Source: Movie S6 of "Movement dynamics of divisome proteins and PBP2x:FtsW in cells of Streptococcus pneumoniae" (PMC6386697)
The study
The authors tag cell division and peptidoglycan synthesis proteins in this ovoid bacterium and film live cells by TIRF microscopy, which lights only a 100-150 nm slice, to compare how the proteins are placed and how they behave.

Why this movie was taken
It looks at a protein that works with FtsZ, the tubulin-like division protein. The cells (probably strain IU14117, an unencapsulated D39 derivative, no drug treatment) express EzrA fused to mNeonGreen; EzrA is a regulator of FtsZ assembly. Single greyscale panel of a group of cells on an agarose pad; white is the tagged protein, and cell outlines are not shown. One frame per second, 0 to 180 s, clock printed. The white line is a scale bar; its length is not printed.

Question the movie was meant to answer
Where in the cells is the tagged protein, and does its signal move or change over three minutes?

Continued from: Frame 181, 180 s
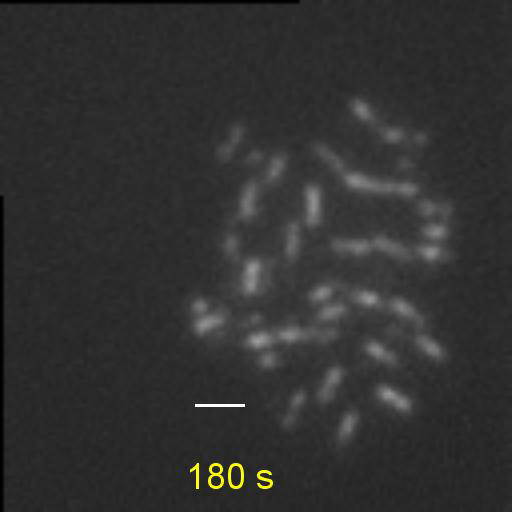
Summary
A pneumococcus divides by building wall at a mid-cell ring organised by FtsZ filaments. The tagged protein, probably EzrA, binds FtsZ and regulates its assembly. It lies in division rings in nearly every cell at 0 s, often with weaker bands alongside that are probably nascent rings. EzrA's density along these rings changes within seconds, and in sparse flanking rings its patches travel. Below the group's middle, a lower-flank patch slides about 0.4 µm from 77 to 98 s, then a patch runs back while one on the upper flank moves the opposite way by 110 s. Another crosses the upper flank from 138 to 152 s. In the right-edge stack, a patch crosses about 0.3 µm between 99 and 110 s. Apparent speeds are mostly 20-30 nm/s. Other rings empty and refill: the one just below the right-hand middle is faint at 27 s, refilled by 38 s, thin by 110 s and filled again by 133 s. The flanking bands also creep outward; the right-edge pair widens from about 0.74 to 0.87 µm. The group loses more than half its signal, probably mainly to bleaching, so local refilling points to turnover.

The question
The movie answers the question. EzrA is concentrated at division rings and flanking bands from 0 to 180 s, although TIRF shows only membrane near the coverslip and cell outlines are missing. Its signal moves in two ways. Patches run around sparse rings in either direction, matching the roughly 30 nm/s reported for EzrA with treadmilling FtsZ in nascent and early equatorial rings (PMC8687745). Opposite travel in two flanks of one set at about 105-110 s, beside a still central ring, argues against drift or tilt. Much more slowly, flanking rings separate from the septum by tens of nanometres. Dense central rings show little resolvable travel, perhaps because overlapping filaments hide it, as reported for septal rings. MapZ, filmed separately in the same study, rarely shows such travel, although its signal is dimmer. FtsZ was not imaged here, so its role in the movement is inferred, and the tag's identity is itself probable.

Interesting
Some changes outrun one treadmilling filament: the brightest patch in the ring just below the right-hand middle shifts about 0.2 µm between 36 and 38 s. Several filaments may overlap, or EzrA may bind and release directly; in other work some EzrA does not follow moving filaments (PMC8687745). I am moderately confident. Two-colour tracking, single EzrA molecules and an FtsZ GTPase mutant would test this.

Flanks that seem to alternate, as below the group's middle at 156 s, may be separate patches passing through the illuminated arc rather than sites competing for EzrA. I am fairly confident for that set, because the patch visibly slides and leaves at one end. Vertically trapped cells would show the whole hoop and settle it.

The right-edge flanks separate by about 40 nm per minute in total. That could be wall growth between septum and nascent rings carrying the rings toward the daughters' equators. The widening is clear in this set and weaker in two others; its cause is inferred. Longer movies with MapZ or a wall label would test whether the rings move with the new wall.

